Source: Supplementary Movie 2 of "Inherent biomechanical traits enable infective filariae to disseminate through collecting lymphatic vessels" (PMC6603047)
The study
The authors label living infective third-stage (L3) larvae of the rodent filarial nematode Litomosoides sigmodontis with a fluorescent dye, inject them into the skin of anaesthetised mice, and film how they behave in the tissue.

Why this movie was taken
It documents the behaviour of larvae after inoculation into the dorsal dermis of the ear, the site chosen for intravital imaging. Larvae were stained with the amine-reactive dye TRITC (red), which labels the whole worm; about 35-50 were injected through a needle near the ear tip in a small volume of saline. The mice used for this imaging were female BALB/c. This is a single-panel view, apparently from a fluorescence stereomicroscope, showing only the red channel; no vessel stain is visible and no tissue structure is labelled, so the exact injection point and the red area at the left edge are not identified. The printed clock (h:min:s) runs from 00:00:30 to 04:19:30, with distinct images about 1 min apart. Scale bar 500 µm.

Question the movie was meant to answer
What do the larvae do after injection into the ear dermis, and does their position change over several hours?

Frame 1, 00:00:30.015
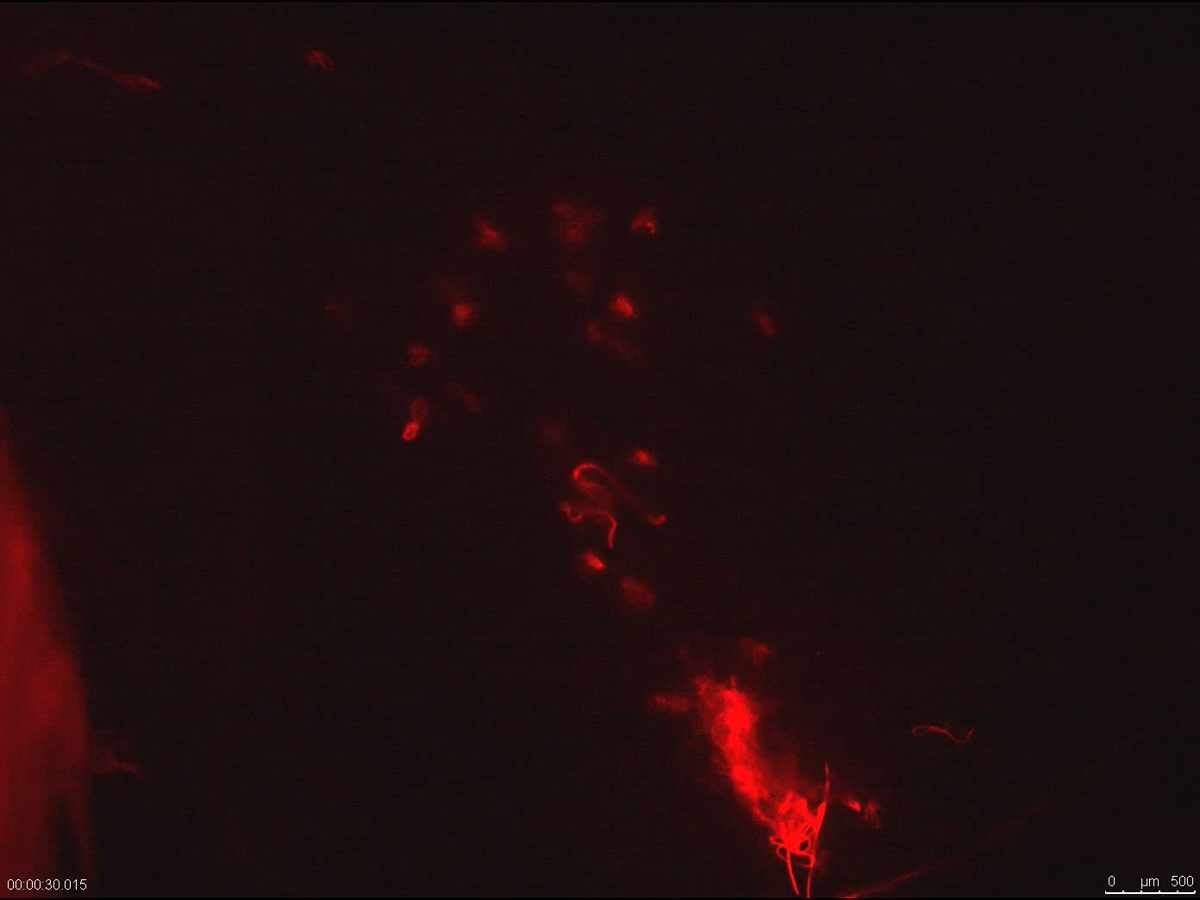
Infective *Litomosoides sigmodontis* L3 larvae have been placed in the dermis of a mouse ear, a collagen-rich layer threaded with blood and lymphatic vessels. In natural infection a mite delivers them to skin. From other work, larvae leave the skin within a couple of days, travel in lymphatics and accumulate in the pleural cavity by days 4-6 (PMC5438187). An L3 moves by bending: longitudinal body-wall muscles contract against a pressurised body cavity and elastic cuticle, so it must find purchase among matrix fibres. TRITC binds exposed amines; being small it also enters the worm and stains internal organs without stopping movement at first (PMC6978462), so it reports where a body lies, not whether it is healthy. The movie asks whether larvae stay where the needle left them or travel over about four hours.

At the start, larvae are already spread over several millimetres. A few lie extended in hooks and waves, while many compact spots are probably coiled larvae or worms deeper in the tissue and out of focus. The dense, elongated mass with looped threads may be a crowded deposit along the needle track, perhaps with leaked dye, but the injection point is unmarked. Fluid pressure during injection could have scattered these worms, as could early crawling; one frame cannot separate the two or show which larvae are motile.

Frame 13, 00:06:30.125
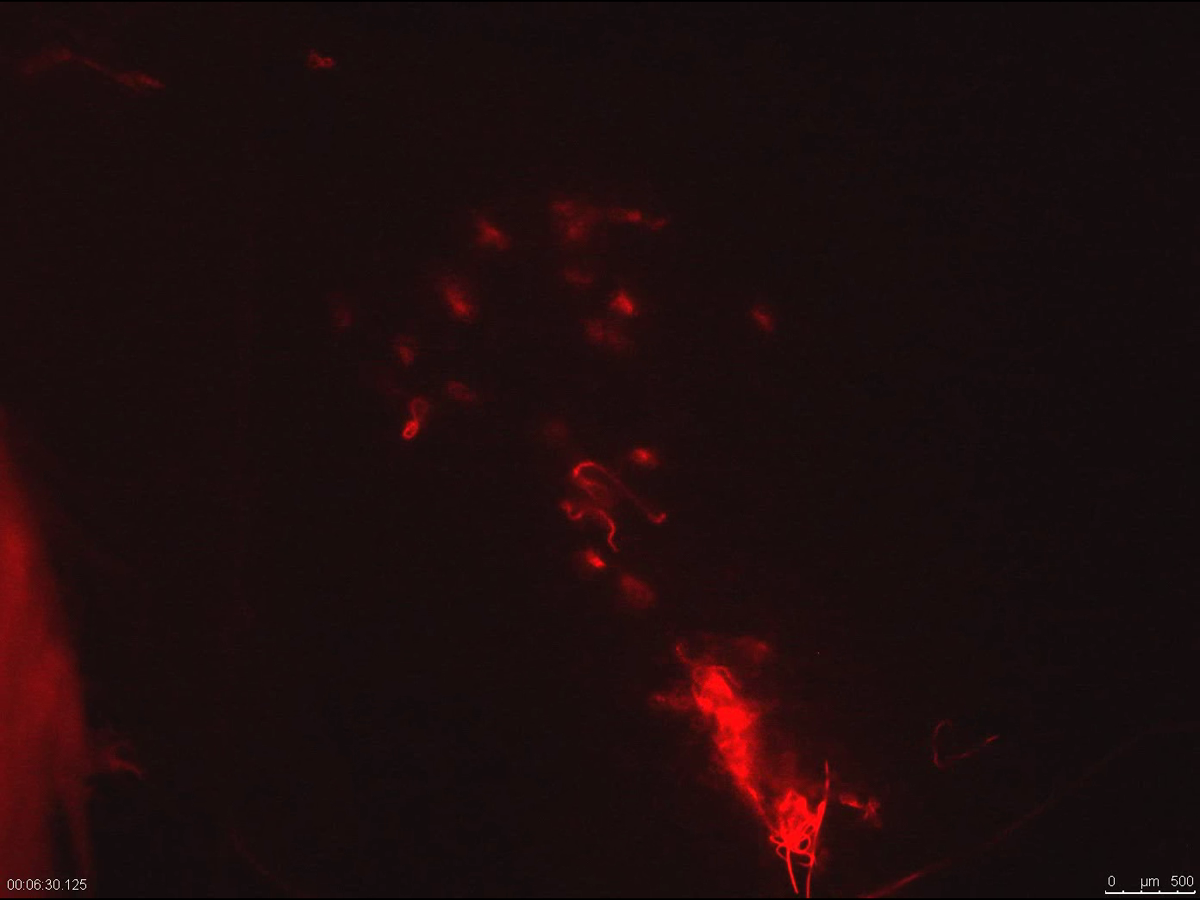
Some larvae are alive and contracting, but over these six minutes they mostly writhe in place and travel little. The isolated larva beside the dense mass takes a new posture every half minute, from a shallow wave to a wide C, a tight loop and then a hook. Alternating contraction of dorsal and ventral body-wall muscle probably drives this bending. From about 2 minutes one stretch near its hooked end stays put while the rest sweeps around it, so part of the body is probably gripped by matrix or lodged in a narrow space.

At the inner end of the mass, loops form and rearrange and a thin curved end now reaches out, so this deposit holds motile worms as well as any leaked dye. Farther away, one compact larva uncoiled by 1:30 and has stayed extended. The two curved larvae in the centre barely changed, so activity differs between individuals; local tissue confinement or injection damage could explain that. The stiff threads at the mass's outer end have not moved and may be dye-coated hairs.

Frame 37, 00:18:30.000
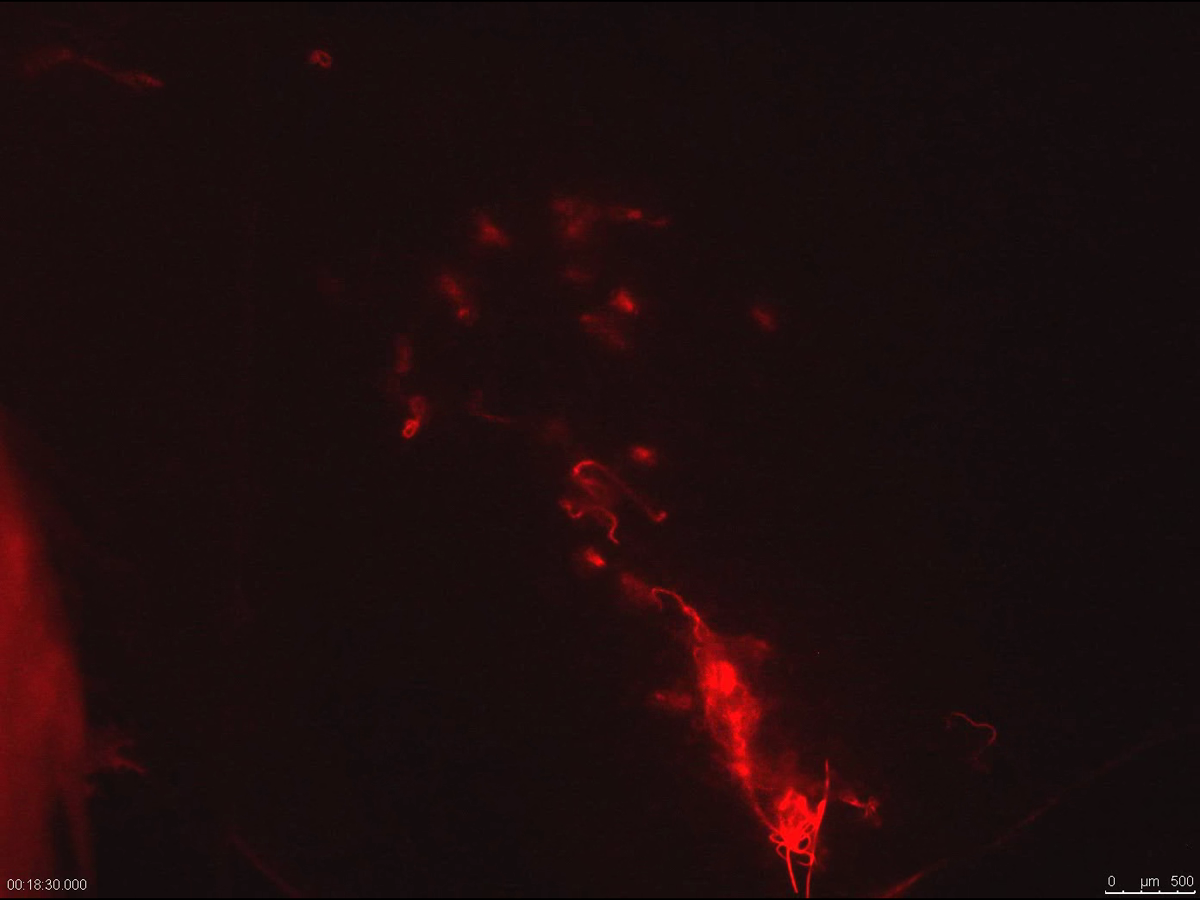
At least one larva has stretched its front well out of the crowded deposit. At 7:30-8:30 a thin end made only a short reach beyond the mass; by 14 minutes a worm had pushed a looped front beyond it, then straightened and bent again into a hook. Two bodies reached out side by side at 15:30-16:00, so more than one worm uses this exit. The leading end now lies roughly 0.3-0.4 mm beyond the earlier edge, with the rest still merged with the deposit, so this is partial extension rather than completed travel. It points toward the scattered larvae, perhaps along a cleft opened by the needle or injected fluid, where fibres resist less and the walls offer purchase.

The isolated larva uncoiled at 14:30-17:00 and threw its free end away from the mass, then folded back, while its other end stayed where it was. It bends vigorously but is held at one point, which explains why it gains no ground. Farther in, a blurred compact larva has become a thin, extended one, so some spots are indeed living worms changing posture or depth. The central pair still holds its place, apart from slight bending at one end.

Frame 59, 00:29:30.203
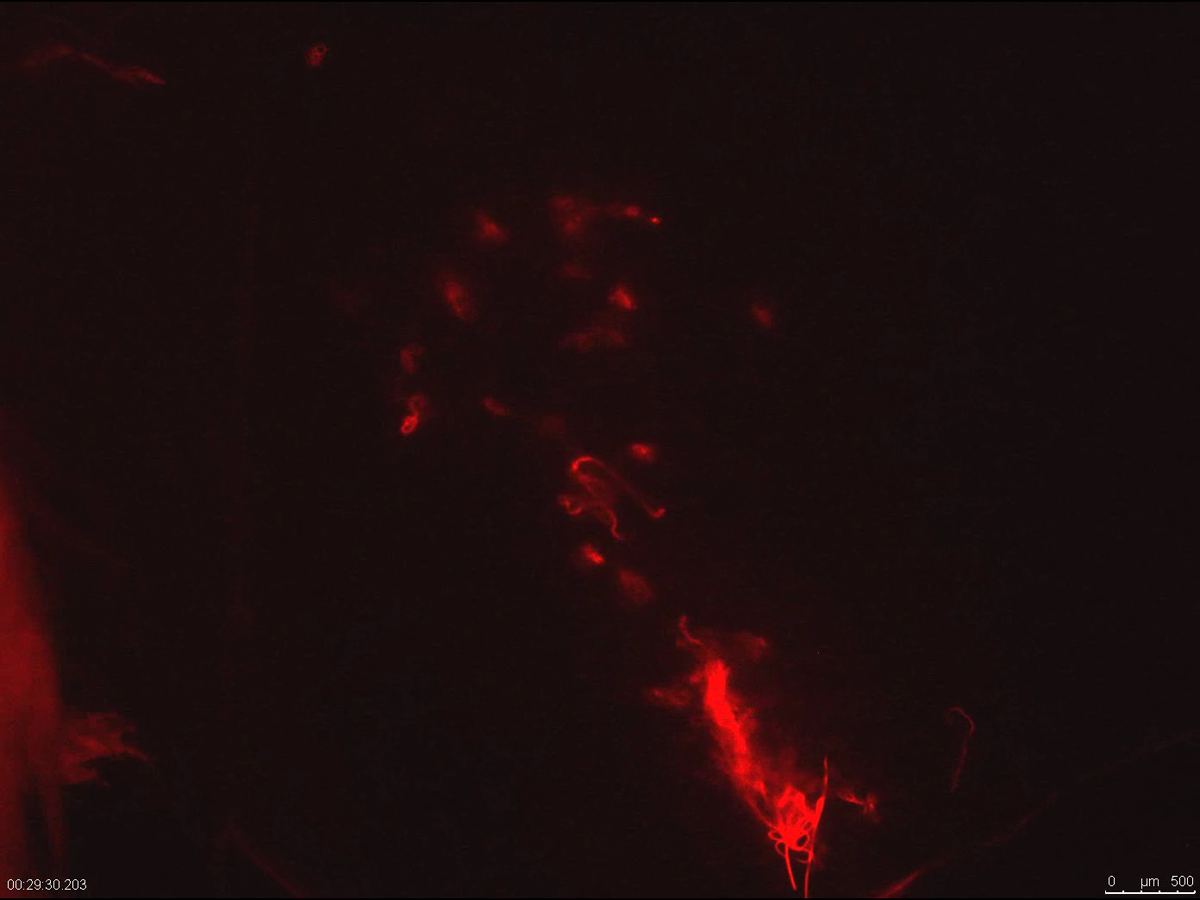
The larva at the deposit's inner end is probing rather than leaving. It straightened at about 20 minutes, drew back into a loop by 22, reached out again at 24, shortened and bent sideways by 26, then put out a short S. Its tip now sits about 0.2-0.3 mm nearer the deposit than at 18:30. The worm probably pushes forward by bending but slips back without firm purchase, or its rear stays caught among its neighbours. More than one worm could be taking turns, since their bodies merge in the deposit.

Inside the deposit, a ring-like tangle opened and then collapsed into a narrow streak, so the crowded worms are still contracting, perhaps confined by a narrow tissue pocket. The isolated larva keeps one hooked end fixed and swings the hanging remainder below it. The faint one beyond the central pair keeps changing posture with little travel. The central pair and most scattered larvae hold position, so at half an hour motility has produced almost no net dispersal.

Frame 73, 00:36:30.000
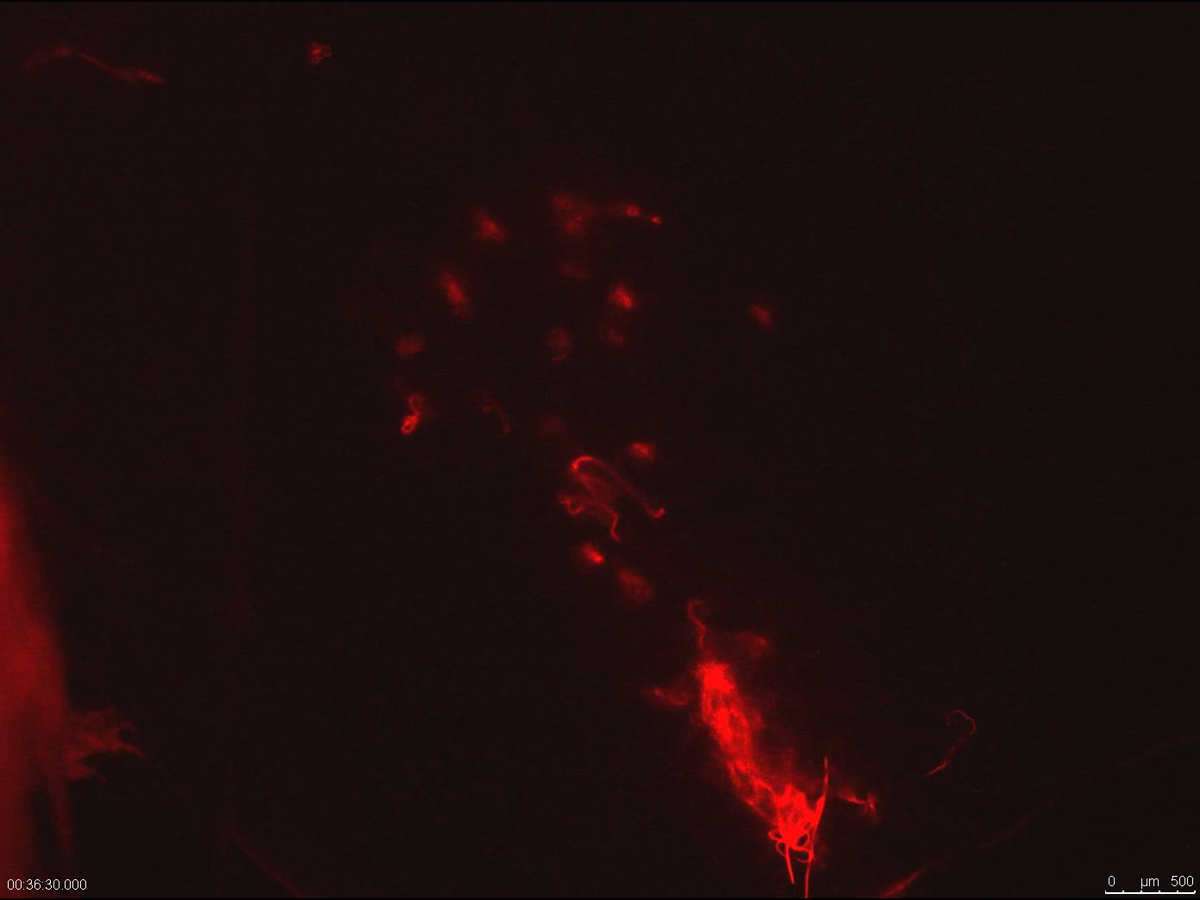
The larva at the deposit's inner end keeps cycling between reaching out and pulling back, without getting free. It extended and hooked its tip by 32-33 minutes, shortened into the deposit's edge at 34, and has now stretched out again, with its tip only about 0.1 mm beyond its position at 29:30. At 35:30 a separate small loop showed beside its base, which supports a second worm sharing that exit, although it could be a coil of the same body. The deposit itself opened into a loose mesh, narrowed and widened again, so its crowded worms are still flexing.

More of the scattered larvae now prove alive. The faint one beyond the central pair unfolded from a compact spot into a thin arc, and farther in a diffuse streak resolved into two spots, either one worm bending through different depths or two worms separating. The isolated larva swung its far end sideways but stayed put. Muscle activity is therefore widespread, yet still yields posture changes rather than migration.

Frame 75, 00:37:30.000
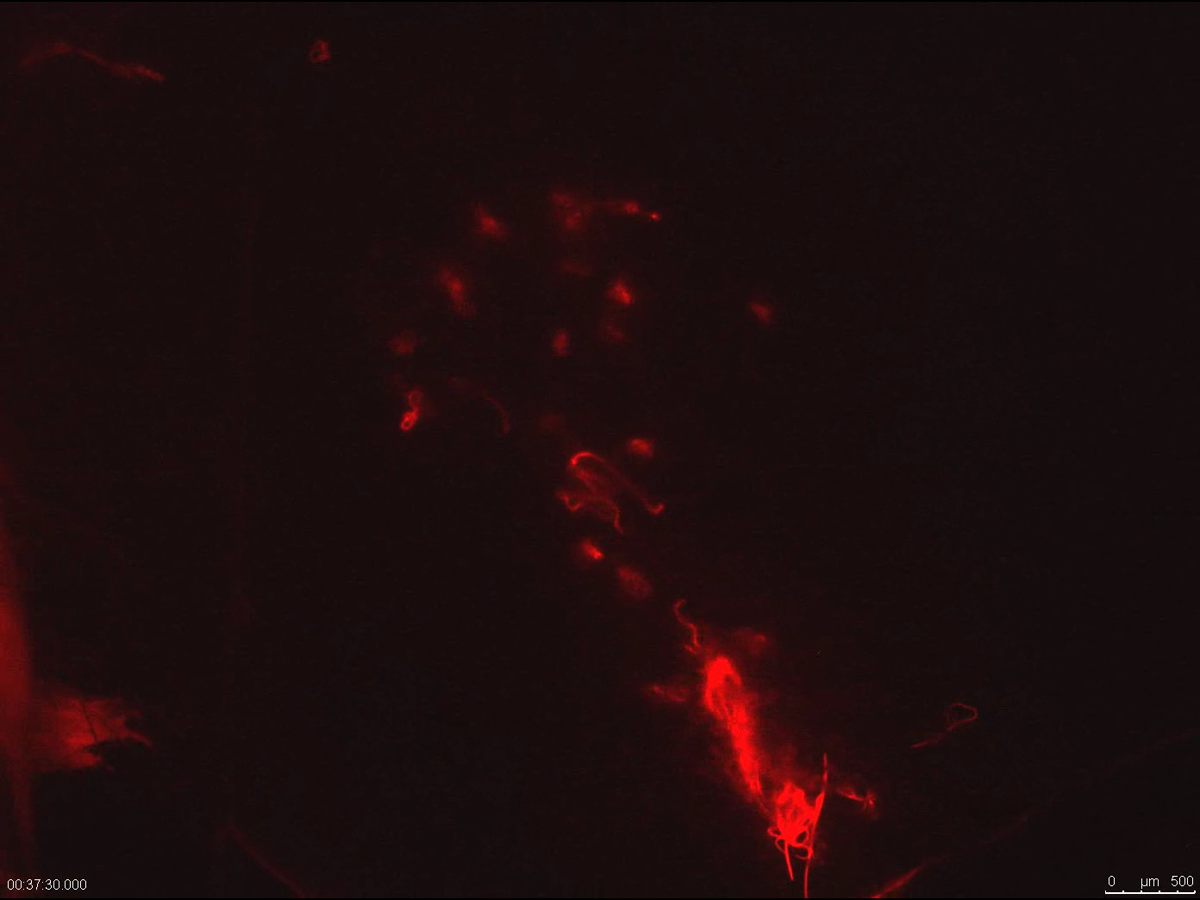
The larvae keep flexing without dispersing. The worm at the deposit's inner end held its hook for half a minute, then swung its tip about 0.1 mm sideways into a shallow S while its base stayed at the deposit's edge. It is probably bending the free front of its body against an anchored or trapped rear. The deposit's open mesh closed into a narrow loop and streak over the same half-minute, so its worms are still pulling against one another. The isolated larva flattened its hook, then opened a loop with a trailing end, again near where it started.

The faint larva beyond the central pair lengthened into a wider arc. The farthest compact spot now resolves as a ring, which supports the idea that such spots are coiled larvae, although a slight refocus may have revealed it. The unidentified structure at the edge shifted abruptly, and many scattered larvae moved together by about 20-30 µm, so that small step is probably ear or mount motion rather than crawling.

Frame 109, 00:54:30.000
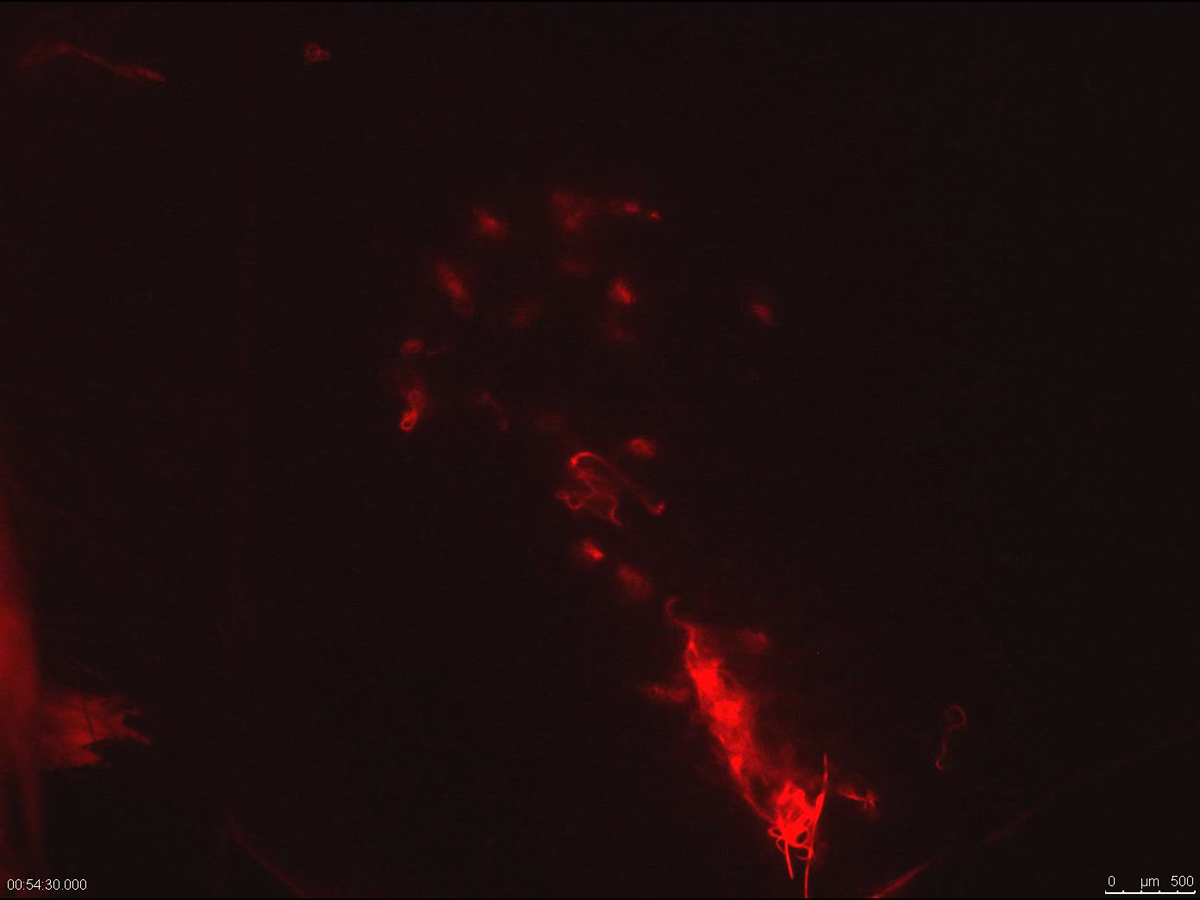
The larvae keep contracting without leaving the site, and the worm at the deposit's inner end has spent another 17 minutes on reversible probing. It withdrew by 40 minutes, put out a short tip at 43, had drawn back by 46, then held a straighter front at 49-51 before hooking again. Its tip now lies within about 0.1 mm of its position at 37:30, so repeated pushing has gained nothing; a trapped rear or poor purchase still fits, as do neighbours taking turns. The deposit's loop collapsed and its inner end now tapers into that protruding body.

Farther in, one compact larva, which had separated from a diffuse neighbour earlier, is crawling slowly. It changes outline from minute to minute and its position shifts in small steps, ending about 0.25 mm away. The stepwise path argues against a mere change of focus, although the shift is still under a body length. A blurred neighbour sharpened and put out a thin end, adding another motile worm. The isolated larva kept swinging its body about its fixed hooked end, the faint one beyond the central pair refolded in place, and the pair itself barely moved.

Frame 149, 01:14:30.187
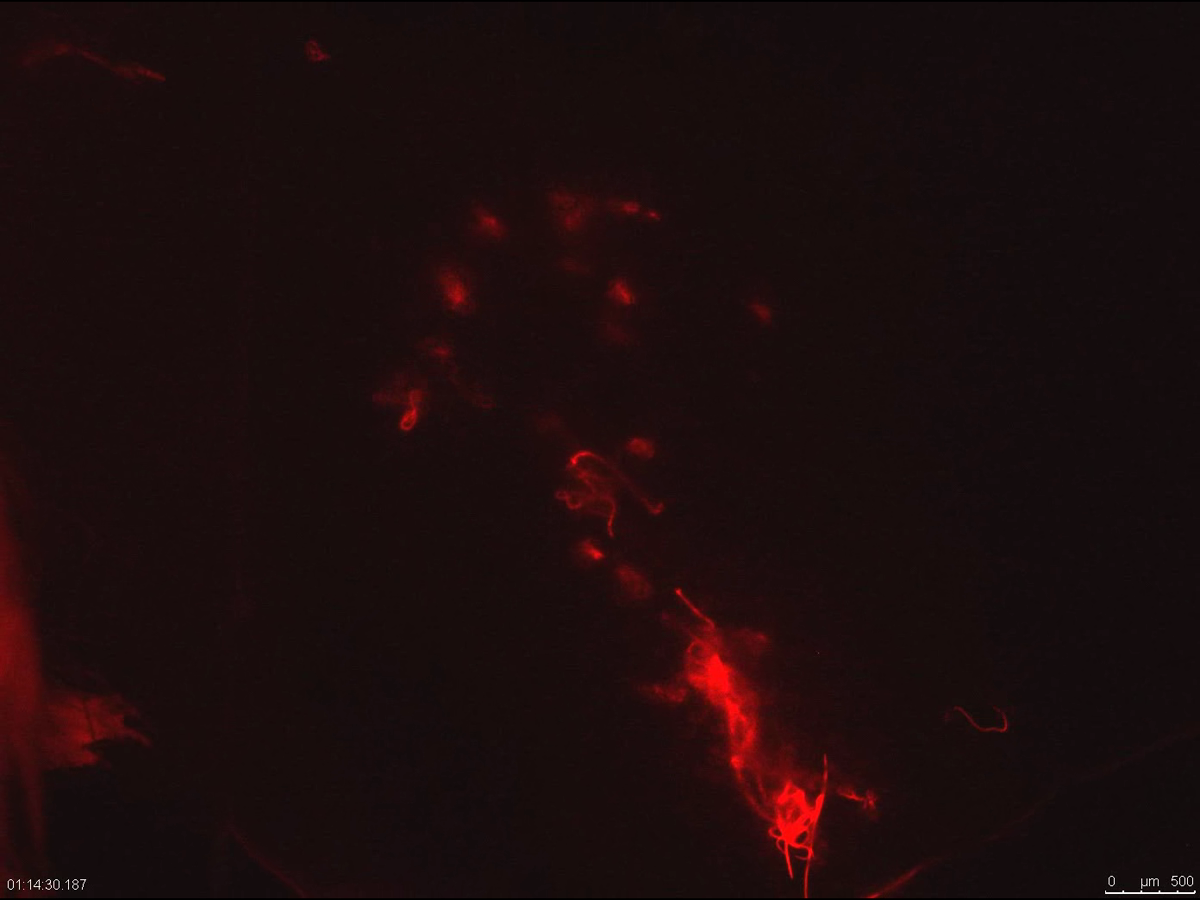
The larvae still spend most muscle activity on bending, but one among the inner group keeps travelling. The compact larva that had begun to crawl moved on until it met a blurred, elongated neighbour at about 1:10, roughly 0.4-0.5 mm from where it lay at 36:30. The two signals now overlap, so changes in that elongated shape may come from either worm. Elsewhere the scatter is nearly unchanged.

The worm at the deposit's inner end reached out by 58 minutes, hooked at 61, shortened by 68, curled, and now projects straight, with its tip less than 0.1 mm from where it was 20 minutes ago. Between 1:11 and 1:15 a second, shorter end showed beside it, and loops opened at its base, so neighbours probably share that exit.

The isolated larva swung its free body about a quarter turn around its fixed end by 64 minutes and has kept roughly that orientation. Its centre moved about 0.2 mm, but the held end did not, so this is reorientation rather than crawling. Haze has appeared beside the looped larva, probably a deeper body. One end of the central pair bent slightly by 58 minutes, then held.

